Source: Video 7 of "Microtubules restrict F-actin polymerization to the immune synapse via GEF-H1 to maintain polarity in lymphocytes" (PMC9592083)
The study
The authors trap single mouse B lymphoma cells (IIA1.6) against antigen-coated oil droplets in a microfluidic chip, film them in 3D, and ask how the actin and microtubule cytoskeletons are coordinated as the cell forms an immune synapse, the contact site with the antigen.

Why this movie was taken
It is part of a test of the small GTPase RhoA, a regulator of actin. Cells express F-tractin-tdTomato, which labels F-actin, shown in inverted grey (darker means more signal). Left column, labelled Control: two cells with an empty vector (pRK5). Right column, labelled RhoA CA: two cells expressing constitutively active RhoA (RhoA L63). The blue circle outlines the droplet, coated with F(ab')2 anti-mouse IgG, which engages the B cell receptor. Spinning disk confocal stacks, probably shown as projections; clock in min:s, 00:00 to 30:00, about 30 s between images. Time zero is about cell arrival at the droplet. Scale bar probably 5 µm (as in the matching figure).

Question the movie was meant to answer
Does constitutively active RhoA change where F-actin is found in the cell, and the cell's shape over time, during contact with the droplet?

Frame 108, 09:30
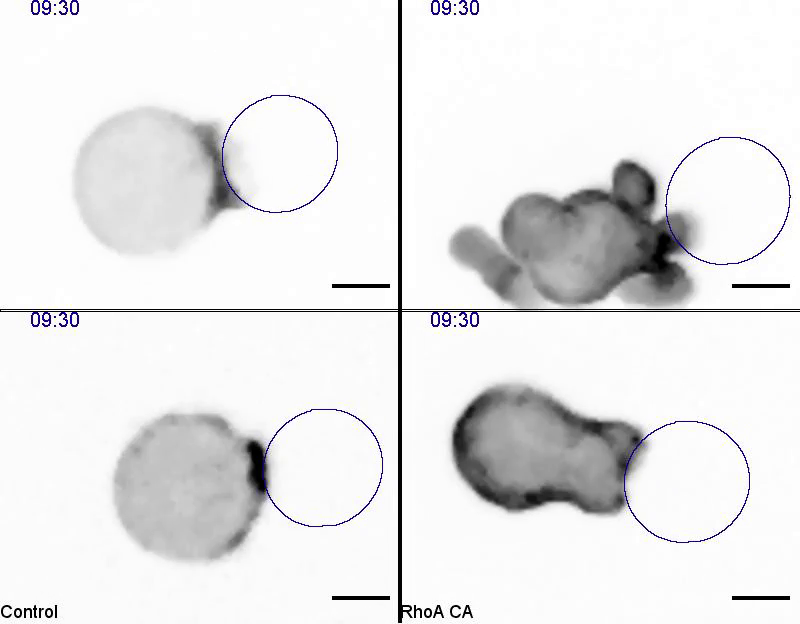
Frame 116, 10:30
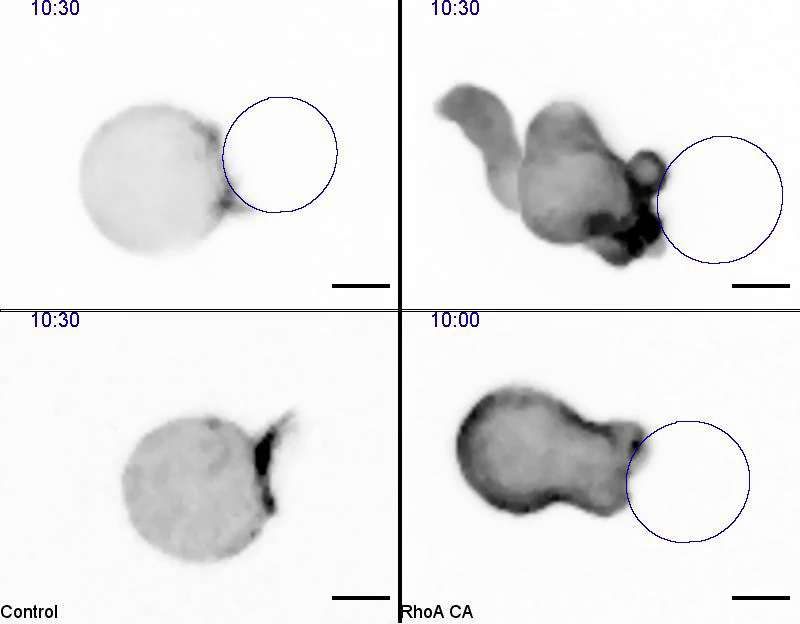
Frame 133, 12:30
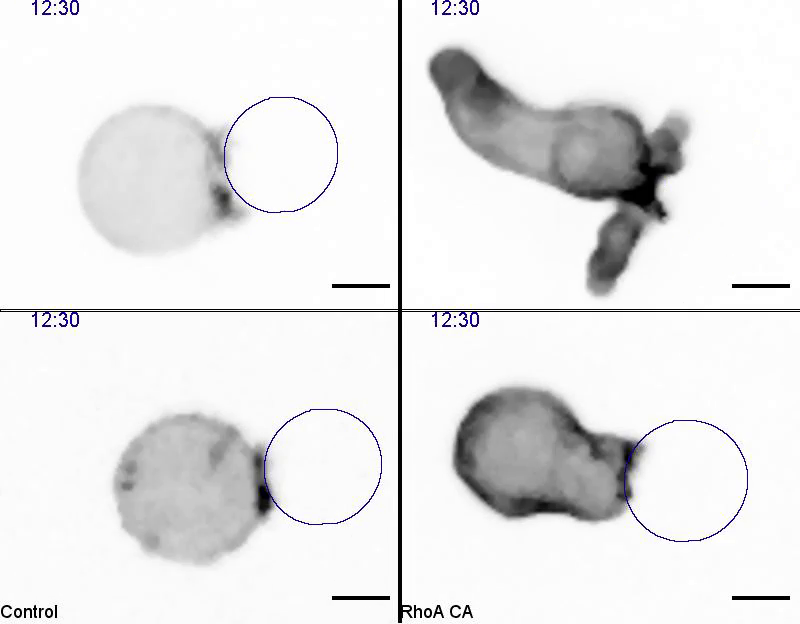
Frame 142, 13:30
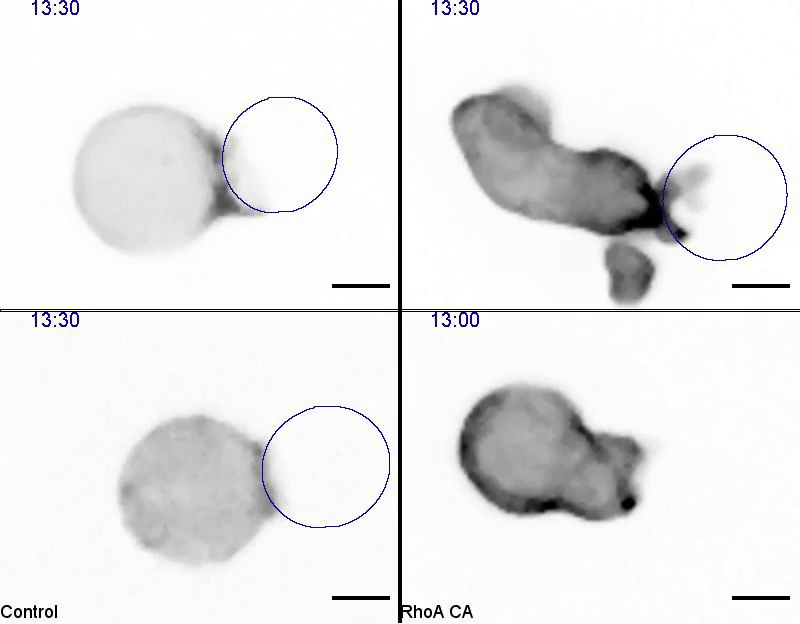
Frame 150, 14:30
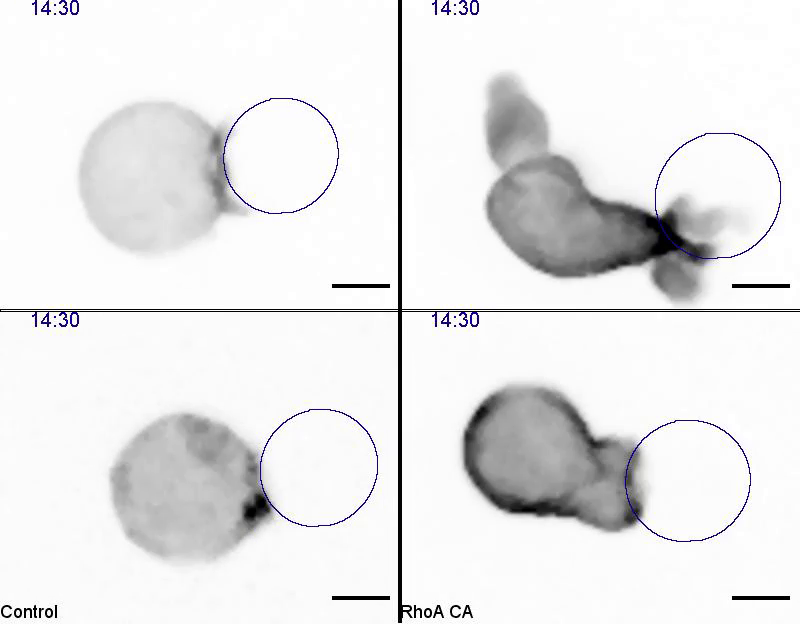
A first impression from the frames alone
Polarity resembles a stable-bleb amoeboid cell anchored to antigen by a uropod-like node and pushing away from it. Seen: from about 09:30 to 25:30 most dense F-actin sits in one compact node beside the droplet, the body tapers into it, and large lobes without a dense rim repeatedly extend from the opposite end (09:30-12:30, 14:30-16:00, 18:00). Known: other cell types with high myosin II activity can adopt a stable-bleb form, with a large actin-poor bleb at one end and actomyosin massed at the other by cortical flow. Inference: the node may be the convergence point of such a flow, so antigen would hold the contractile rear rather than an Arp2/3-built spreading front. F-actin near the droplet would then not mean a synapse, and a localisation index would misread this cell.

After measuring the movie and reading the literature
Actin knot beside antigen, lobes pushed out behind
One of the two B cells shown with over-active RhoA kept most of its densest actin in a knot beside the antigen droplet while lobes came and went on its other side; the second cell had the reverse arrangement, and the movie cannot test whether antigen holds a contractile rear.

What cannot be tested comes first: the movie has one channel, F-actin, at 30 s intervals. Myosin II, antigen, BCR, nucleator and cortical flow are all unseen, so the claim that antigen holds a contractile rear is untested. The pattern itself appears in 1 of 2 RhoA CA cells.

A control B cell here stays round and gathers F-actin at the droplet. In the lobed RhoA CA cell, between 09:30 and 25:30, nearly all of the densest F-actin forms one blob (median 98% of dense area, 59% before) touching or almost touching the droplet outline in projection, with the farthest tip at 169° from it. Lobes reach up to 16 µm from the body centre.

Much of the description fails or is weaker. The densest pixels hold only 10-22% of the cell's signal, and the quarter nearest the droplet holds 30%, below both controls. Lobes are not shown to lack a rim, although my measure performed poorly on its positive control. The body moves from 6 to 10 µm from the droplet and back to 3 and 6 µm, so there is no net push. Lobes extend and shorten. A lobe and dense pole existed at 00:00, the brightest actin sat in the far lobe at 02:00-02:30, and the node faded near 27:00 before one stood on the droplet's other flank.

The orientation repeats in none of four other RhoA-raised cells: 125°, 132°, 96° and 152°, against 28° here. Four controls lie at 7-16°, but RhoA WT and DN DMSO cells in Video 8 lie at 49° and 120°, so droplet-side actin is common, not universal.

Zebrafish progenitors given caRhoA do become stable-bleb cells, with flow near 30 µm/min, which would cross about 15 µm between these images. B cell synapses can themselves contain mDia1-built, myosin-driven arcs, so contractile does not mean non-synaptic.

The paper prints this very cell in Fig. 7A and reports deformation, blebbing and non-polarized actin; Fig. 7D includes RhoA CA cells with maxima near the droplet.

My guess, about 55%, is a blebbing RhoA-high cell that keeps actin at its contact; stable-bleb or uropod polarity gets about 20%, coincidental polarity 15%, an abnormal cell or artefact 10%. What remains is one cell's description and a caution, by inference: a 2 µm enrichment measure cannot tell a synapse from another actin mass beside the droplet.

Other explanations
1. Stable-bleb or uropod-like polarity with cortical flow into the node (first reader). About 20%.
For: actin-dense pole opposite the lobes, tapered body; caRhoA drives this form in zebrafish progenitors (PMC4328143).
Against: that form is an invariant pear with one persistent front, whereas these lobes extend and shorten; no rim depletion shown; no net displacement; the other RhoA CA cell has its dense actin away from the droplet.
Untestable: reported caRhoA flow of about 30 µm/min would cross about 15 µm between images.

2. Cell-intrinsic polarity that met the droplet dense-end first, contact coincidental. About 15%.
For: far lobe and dense pole present at 00:00; orientation varies from 28° to 152° across five RhoA-raised cells.
Against: brightest actin moved to the far lobe at 02:00-02:30, so the early pole was not kept; the later node stays at the droplet for 16 min and a dense node is again there after it faded.

3. Formin (mDia1) actomyosin arcs at the synapse, over-contracted into a knot. A molecular version of the best guess, no separate probability.
For: mDia1 arcs occur at B cell synapses, including A20 cells (PMC9142150), the parent line of IIA1.6.
Against: those arcs were promoted by ICAM-1; no evidence either way here.

4. Unhealthy or over-expressing cell, or trap and projection effects. About 10%.
For: one extreme cell; the checklist lists plasmid overexpression and poor health among exclusions.
Against: authors kept it; total signal is fairly steady through the window (2.99 to 2.85, range 2.60-3.34), though it dips to 1.84 at 27:30.

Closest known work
Nearest: PMC4328143 (passages read), stable-bleb cells in zebrafish; high myosin II or caRhoA gives a pear shape with rear actomyosin and rearward flow. Same: RhoA activation, dense pole opposite an expanded front. Differs: invariant shape, measured flow, no antigen contact.
PMC9592083 (source, passages read): same cell shown; deformation, blebbing and actin mislocalization reported; no node-lobe axis found described.
PMC2808253 (passages read): T cells with nocodazole raise RhoA activity, bleb, lose a stable uropod and turn often; uropod receptors and ERM still cluster. Differs: drug not RhoA CA, no antigen.
PMC9142150 (passages read): mDia1 and myosin 2A arcs at the B cell synapse, including A20 cells, so 'contractile' and 'synapse' are not alternatives. Differs: no RhoA CA, no blebs.
Not opened, abstracts only: PMC10635396, PMC4522647, monocyte and cancer-cell leader blebs.
Left as new: only the description of a node at antigen opposite transient lobes, in one published cell.

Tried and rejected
Rim depletion in far lobes, two edge measures: no consistent difference, and the positive control performed poorly. Lobe growth against node growth at lags -4 to +4 images: correlations -0.24 to 0.20; lobe length against node fraction -0.27, p = 0.13. Geodesic-distance kymograph for flow: no usable streaks at 30 s. Net movement away: rejected. Same orientation in other RhoA-raised cells: 0 of 4. My earlier wording 'exaggerated' synaptic accumulation: dropped, since the near-droplet share is below both controls. Literature searches on B cell uropod-antigen contact, lymphoma polarized blebbing and RhoA CA synapses gave no direct match in titles and abstracts.

